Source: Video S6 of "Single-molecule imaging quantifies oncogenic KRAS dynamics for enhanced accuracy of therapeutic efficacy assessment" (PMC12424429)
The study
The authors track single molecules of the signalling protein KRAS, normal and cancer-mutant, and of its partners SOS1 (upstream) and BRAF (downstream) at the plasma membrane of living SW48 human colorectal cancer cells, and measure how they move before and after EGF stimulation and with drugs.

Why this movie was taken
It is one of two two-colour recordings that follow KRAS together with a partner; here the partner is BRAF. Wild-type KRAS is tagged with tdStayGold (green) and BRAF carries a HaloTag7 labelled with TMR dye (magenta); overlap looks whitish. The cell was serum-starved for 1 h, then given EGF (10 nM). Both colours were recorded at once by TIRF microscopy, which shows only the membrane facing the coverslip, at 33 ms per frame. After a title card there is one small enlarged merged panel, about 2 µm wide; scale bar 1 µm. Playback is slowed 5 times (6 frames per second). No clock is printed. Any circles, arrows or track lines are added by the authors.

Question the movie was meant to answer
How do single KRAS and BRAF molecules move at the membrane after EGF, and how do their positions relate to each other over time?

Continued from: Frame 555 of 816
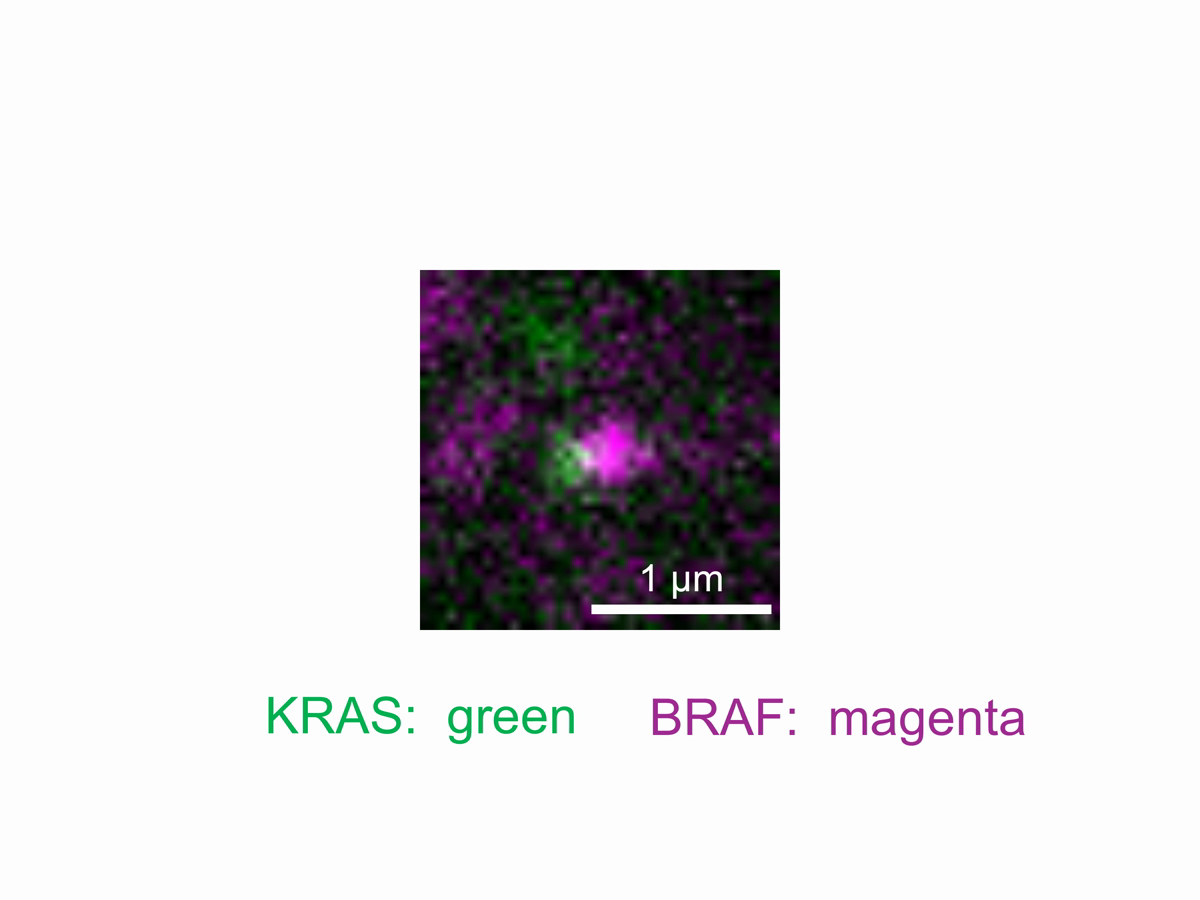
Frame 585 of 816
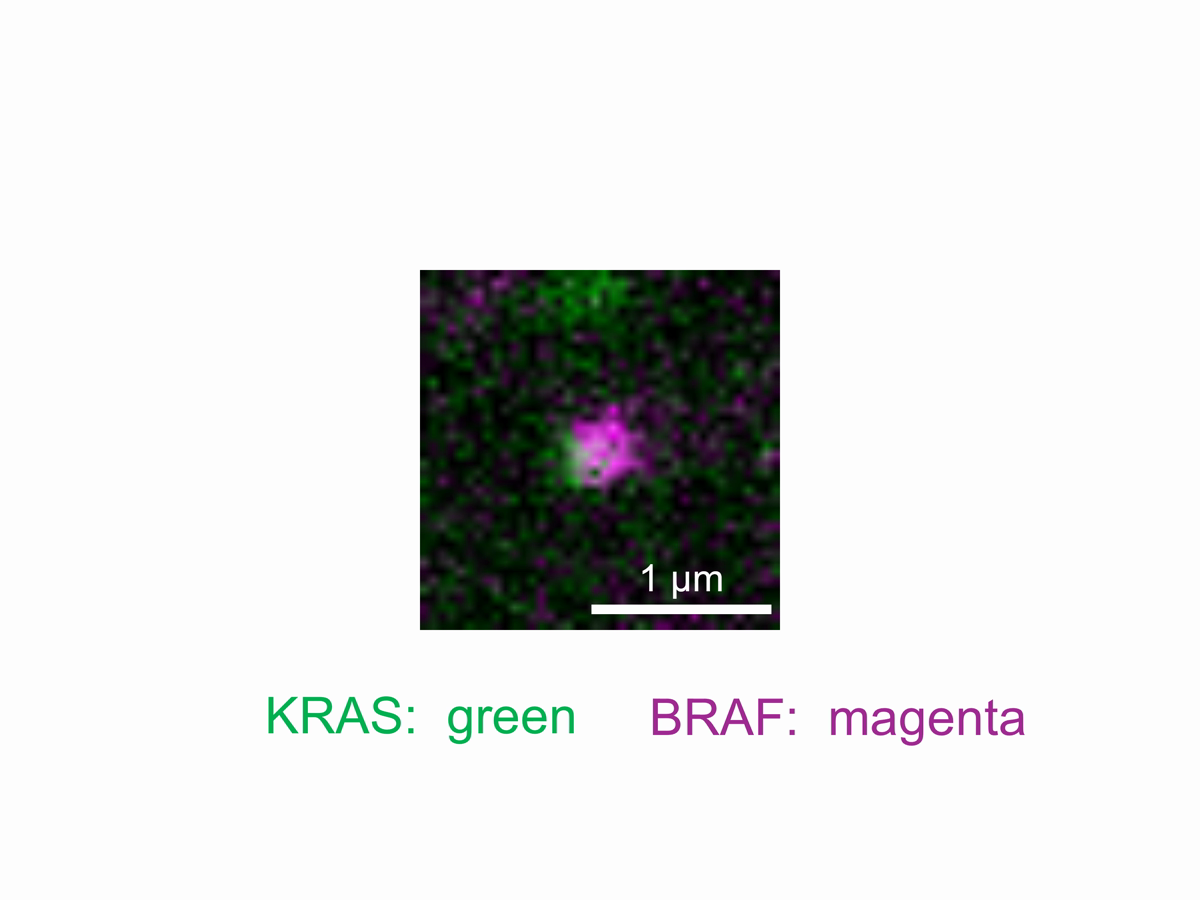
KRAS and BRAF remain in the same slow assembly, and their signals overlap a little more. Over three exposures (about 100 ms), BRAF has stayed within roughly 0.05 µm, when free diffusion at 0.5 µm²/s would typically carry it about 0.45 µm, so its stay reaches almost 0.6 s. The pale overlap has widened from a narrow seam to much of BRAF's KRAS-facing side, but the centres have closed only from about 0.19 to 0.14 µm. A change that small lies within the exposure-to-exposure scatter of a dim KRAS, so it does not show the two coming into direct contact, and a fixed colour offset remains possible.

The neighbouring KRAS drifts about 0.2 µm at a time, then a broad KRAS appears about 0.7 µm away at the edge; in one exposure that is too long for a typical diffusive step, so it is more likely another molecule. The diffuse BRAF beside the pair has thinned without forming a spot, as expected for unbound BRAF or noise.

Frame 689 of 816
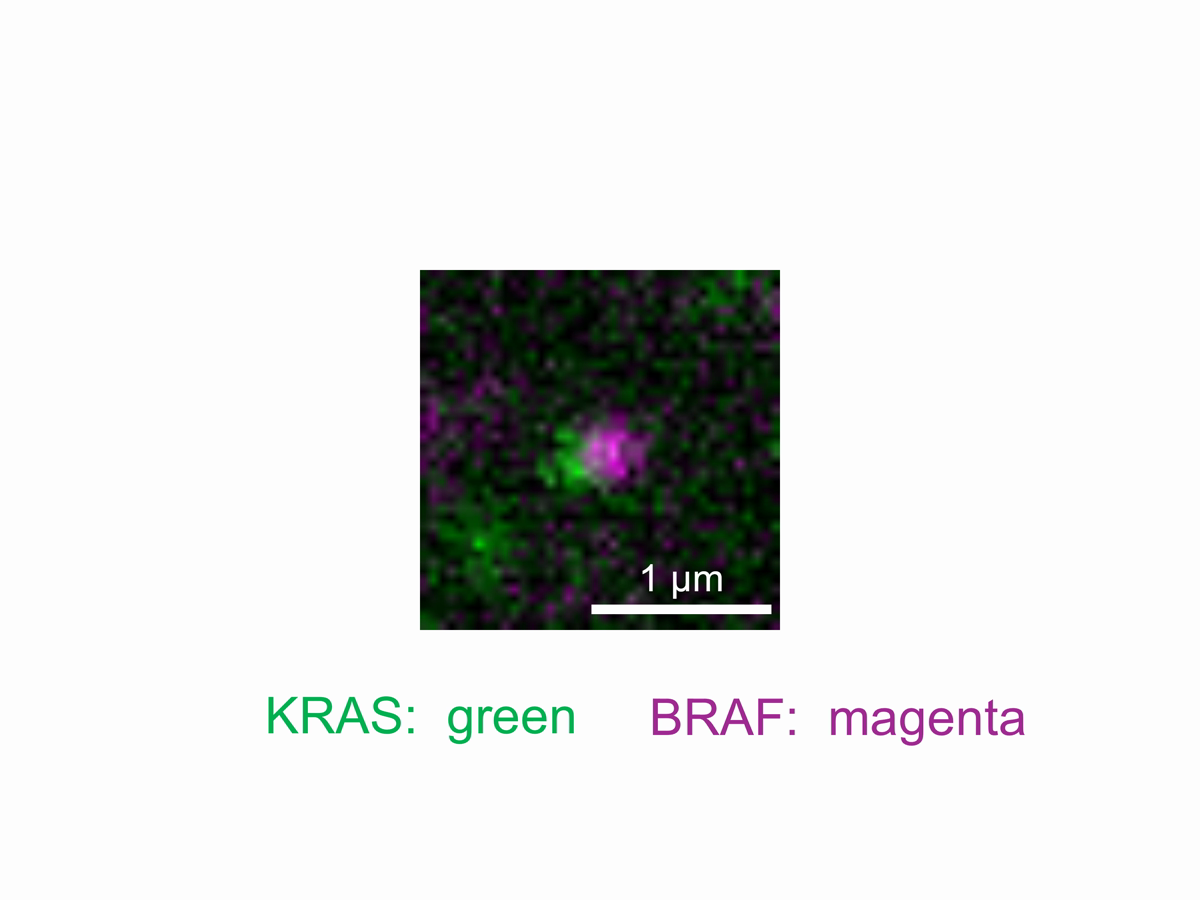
KRAS and BRAF remain in the same slow assembly, but they are not locked rigidly together. Over ten exposures (about 330 ms) BRAF has stayed within roughly 0.05 µm, when free diffusion at 0.5 µm²/s would typically carry it about 0.8 µm; its stay is now around 0.9 s and the KRAS site's about 1.5 s (assuming the authors' crop does not follow the pair). Their centres reach about 0.24 µm apart, come back to about 0.15 µm, then lie about 0.2 µm apart, with KRAS always on the same flank. Averaged over several exposures, KRAS has slipped about 0.1 µm sideways along BRAF since their first contact, while BRAF stayed put. A fixed colour offset cannot make such a shift, so two molecules jostling in one small domain now fit better than one direct, rigid complex.

BRAF brightens, then ends dimmer while still compact, so there is no visible release. A second BRAF appeared at the edge, about 0.9 µm away, for two exposures and was then gone, probably a brief membrane visit. Neighbouring KRAS also comes and goes, so long retention remains particular to this pair.

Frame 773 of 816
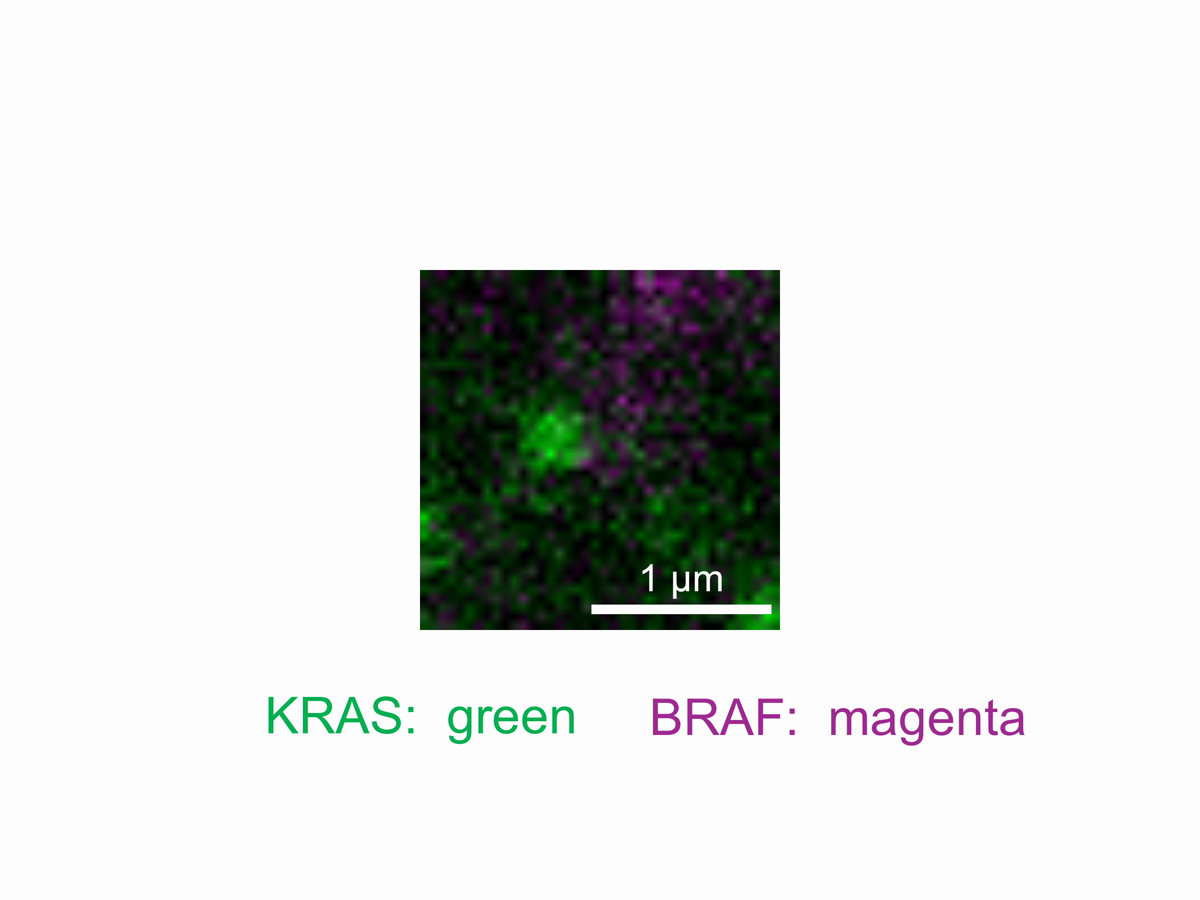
KRAS and BRAF have finally parted, at least as visible signals, and KRAS outlasts BRAF. BRAF stayed compact beside KRAS for about 170 ms more, bringing its stay to roughly 1.1 s. It then vanished from one 33 ms exposure to the next, while KRAS remained clear about 0.2 µm from BRAF's last site. This abrupt loss fits one BRAF falling off the membrane, but TMR bleaching in a single step would look the same. In that exposure a faint diffuse BRAF streak reaches from near the site to almost 1 µm away, which could be the released molecule, but similar diffuse patches come and go here, so it may be noise or other BRAF.

Two exposures after BRAF disappears, KRAS moves about 0.15 µm farther from its site in a single step, roughly twice its largest earlier step, and looks broader. Its restraint may be loosening, which slightly favours dissociation over bleaching, though one step is weak evidence; free diffusion at 0.5 µm²/s would typically carry it about 0.26 µm. The KRAS signal does not brighten when BRAF is lost, so BRAF was not what kept it dim. A direct complex remains unproven.

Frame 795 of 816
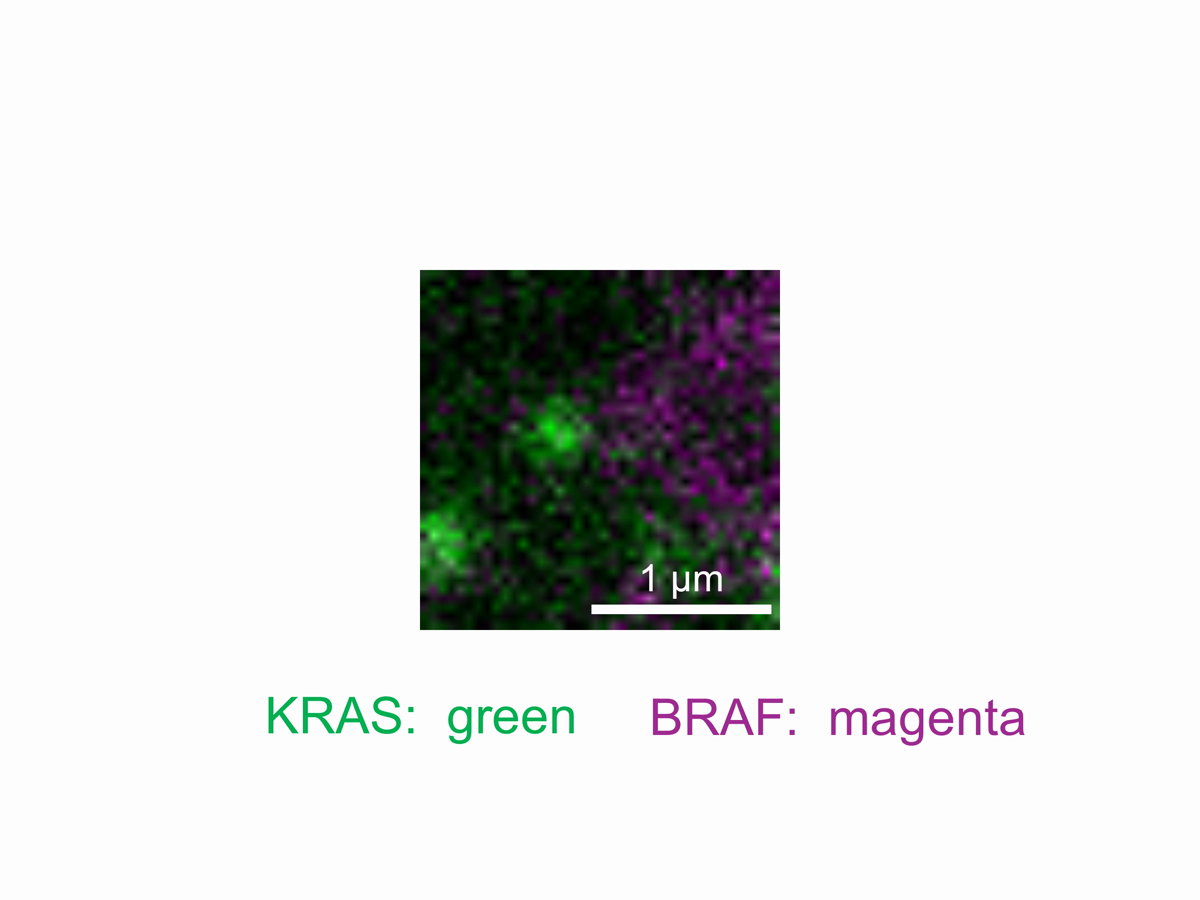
KRAS remains held after BRAF's signal is lost, so visible BRAF is not what keeps it slow. Over two exposures (about 70 ms), KRAS has shifted only about 0.04 µm, when free diffusion at 0.5 µm²/s would typically carry it about 0.36 µm, and it ends slightly more compact. It has not returned to its place beside BRAF's last site, so it seems to have hopped about 0.2 µm and settled again rather than been freed; the case for dissociation over TMR bleaching is left close to even. KRAS was slow before BRAF arrived and is slow now, about 1.8 s in all, which favours another tether or a small membrane domain; a bleached BRAF still bound cannot be excluded.

Diffuse BRAF thins, then spreads over more than 1 µm beside KRAS without a compact spot. That is too broad for one membrane-bound molecule, so it is probably fast cytosolic BRAF in the TIRF layer, or noise, rather than rebinding. Another KRAS becomes clear at the edge, about 0.9 µm away.

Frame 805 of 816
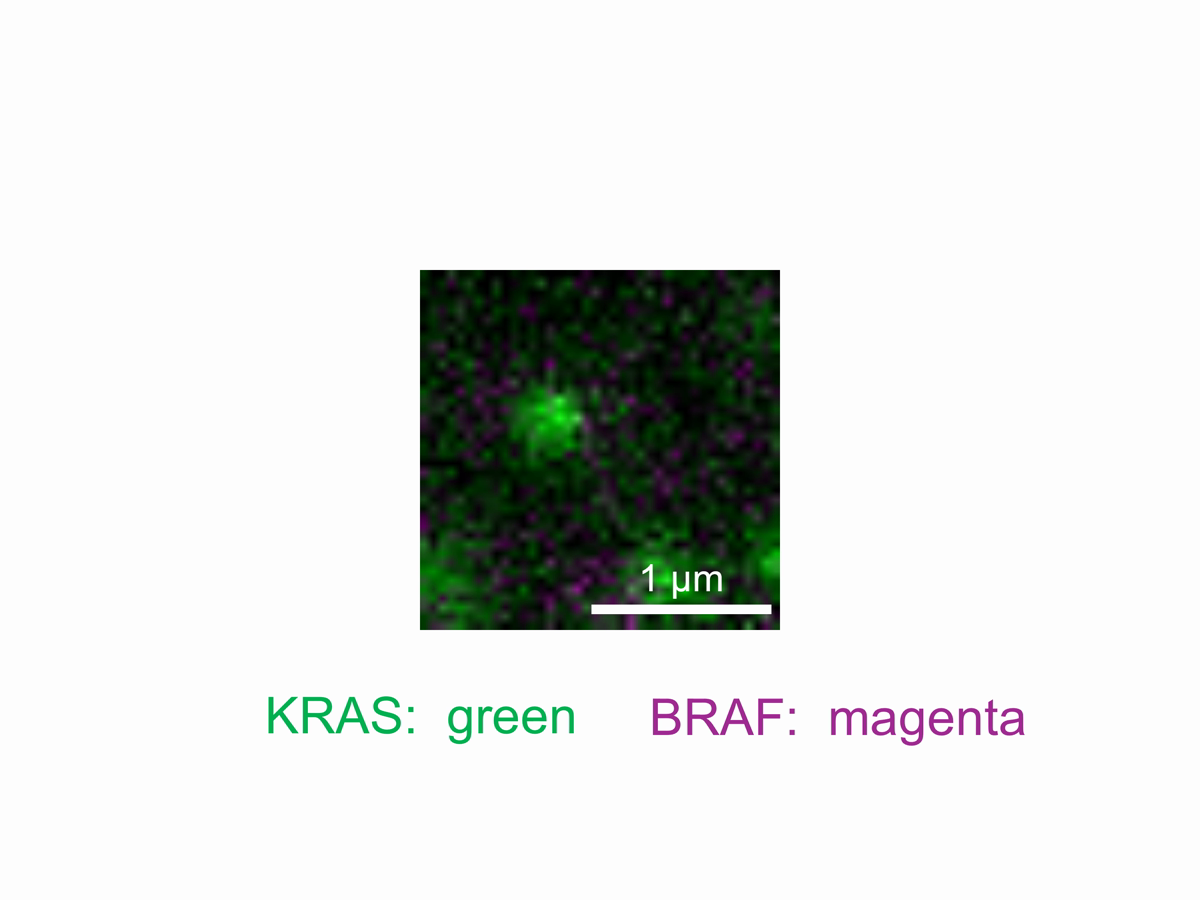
KRAS is still held after losing visible BRAF, while the molecules around it keep exchanging. In one exposure (33 ms), KRAS has shifted about 0.09 µm, when free diffusion at 0.5 µm²/s would typically carry it about 0.26 µm, so its stay reaches almost 1.9 s. It moves again in the direction away from BRAF's last site and now lies nearly 0.3 µm from where it stood beside BRAF, so it wanders more than it did then, but still less than free KRAS usually does. Its signal is slightly brighter and about as wide as before, which fits the same single molecule.

The diffuse BRAF beside KRAS has cleared, leaving only sparse speckle and no spot on KRAS. Clearance over more than 1 µm within one exposure fits cytosolic BRAF passing through the TIRF layer, or noise, and argues against membrane-bound BRAF gathering for a rebinding.

The edge KRAS has become dim and spread, as expected if it resumed free diffusion, and two others appear about 1 and 1.5 µm from the held KRAS. The restraint therefore remains local, with its tether unidentified.

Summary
KRAS diffuses in the inner leaflet of the plasma membrane. From other work, EGF acts through SOS1 to load KRAS with GTP, and KRAS-GTP then recruits BRAF from the cytosol to signal through MEK and ERK.

Here, most KRAS molecules crossed the small membrane area quickly, but one stopped near frame 221. It stayed within a few tenths of a micrometre for about 1.9 s (57 exposures), until the end. For its first 0.5-0.6 s it had no visible BRAF beside it, while other BRAF molecules made brief visits about 1 µm away.

A dim BRAF came close over two exposures, and at frame 409 it was bright and compact about 0.2 µm from this KRAS. Both then stayed nearly still, side by side, for about 1.1 s. BRAF vanished within one exposure (frame 743 to 753), by release or TMR bleaching. KRAS then shifted about 0.15 µm in one step, but remained slow without visible BRAF. A small slow assembly or membrane domain probably retained both; a direct complex was not shown. The GTP state of KRAS was not visible.

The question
The movie answers this partly. Neighbouring KRAS moved in large steps, roughly as free diffusion predicts, while one KRAS was confined before, during and after BRAF's visit (frames 221-805). BRAF appeared as brief visits of about two exposures (frames 211-221, 283-295 and 607-617) and as one long, nearly immobile stay (frames 409-743). During that stay, its centre lay 0.13-0.24 µm from KRAS. About 0.15 µm of this was constant and could be colour misalignment, although KRAS and SOS1 coincide within about 0.03 µm in the companion recording. KRAS also slipped about 0.1 µm sideways relative to BRAF, which misalignment cannot explain.

This shows sustained proximity, followed by loss of BRAF first. It does not show direct binding, because the pair never travelled together. With one small area and no record before EGF, it also cannot show that EGF caused the encounter.

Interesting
1. KRAS stopped about 0.5 s before tagged BRAF came near and stayed slow after it vanished. A pre-existing site may therefore recruit BRAF. KRAS moved slightly less per exposure with BRAF (0.036 µm) than before (0.048 µm), and more after (0.076 µm, only six steps), so BRAF may tighten the restraint. I am fairly sure of the order, but not of the cause, since untagged RAF could be present. Tests: track a RAF-binding-deficient KRAS, deplete endogenous RAF, and image receptor, GRB2 or actin markers at pause sites.

2. The held KRAS switched between two brightness levels: full before BRAF, about half when BRAF arrived, full again for four exposures (frames 451-481), then near half to the end. It stayed near half after BRAF was lost, so energy transfer to TMR is an unlikely main cause. One copy of the tandem tag going dark (tdStayGold is a tandem dimer, PMC11009113) fits better, although the first drop coincided with BRAF's arrival. Tests: measure StayGold lifetime, and look for half-steps in KRAS without BRAF.

3. BRAF stayed about 1.1 s beside KRAS, but under 0.1 s elsewhere. In the study's separate BRAF recording, only about 5% of spots lasting at least three exposures stayed 1.1 s or longer, by simple spot linking. Two binding modes are possible, perhaps brief RAS contact and stable engagement, but one broad distribution would look the same. Confidence is low from one long event, with bleaching shortening apparent stays. Tests: collect dwell times at several laser powers, and compare BRAF mutants in the RAS-binding or cysteine-rich domain.

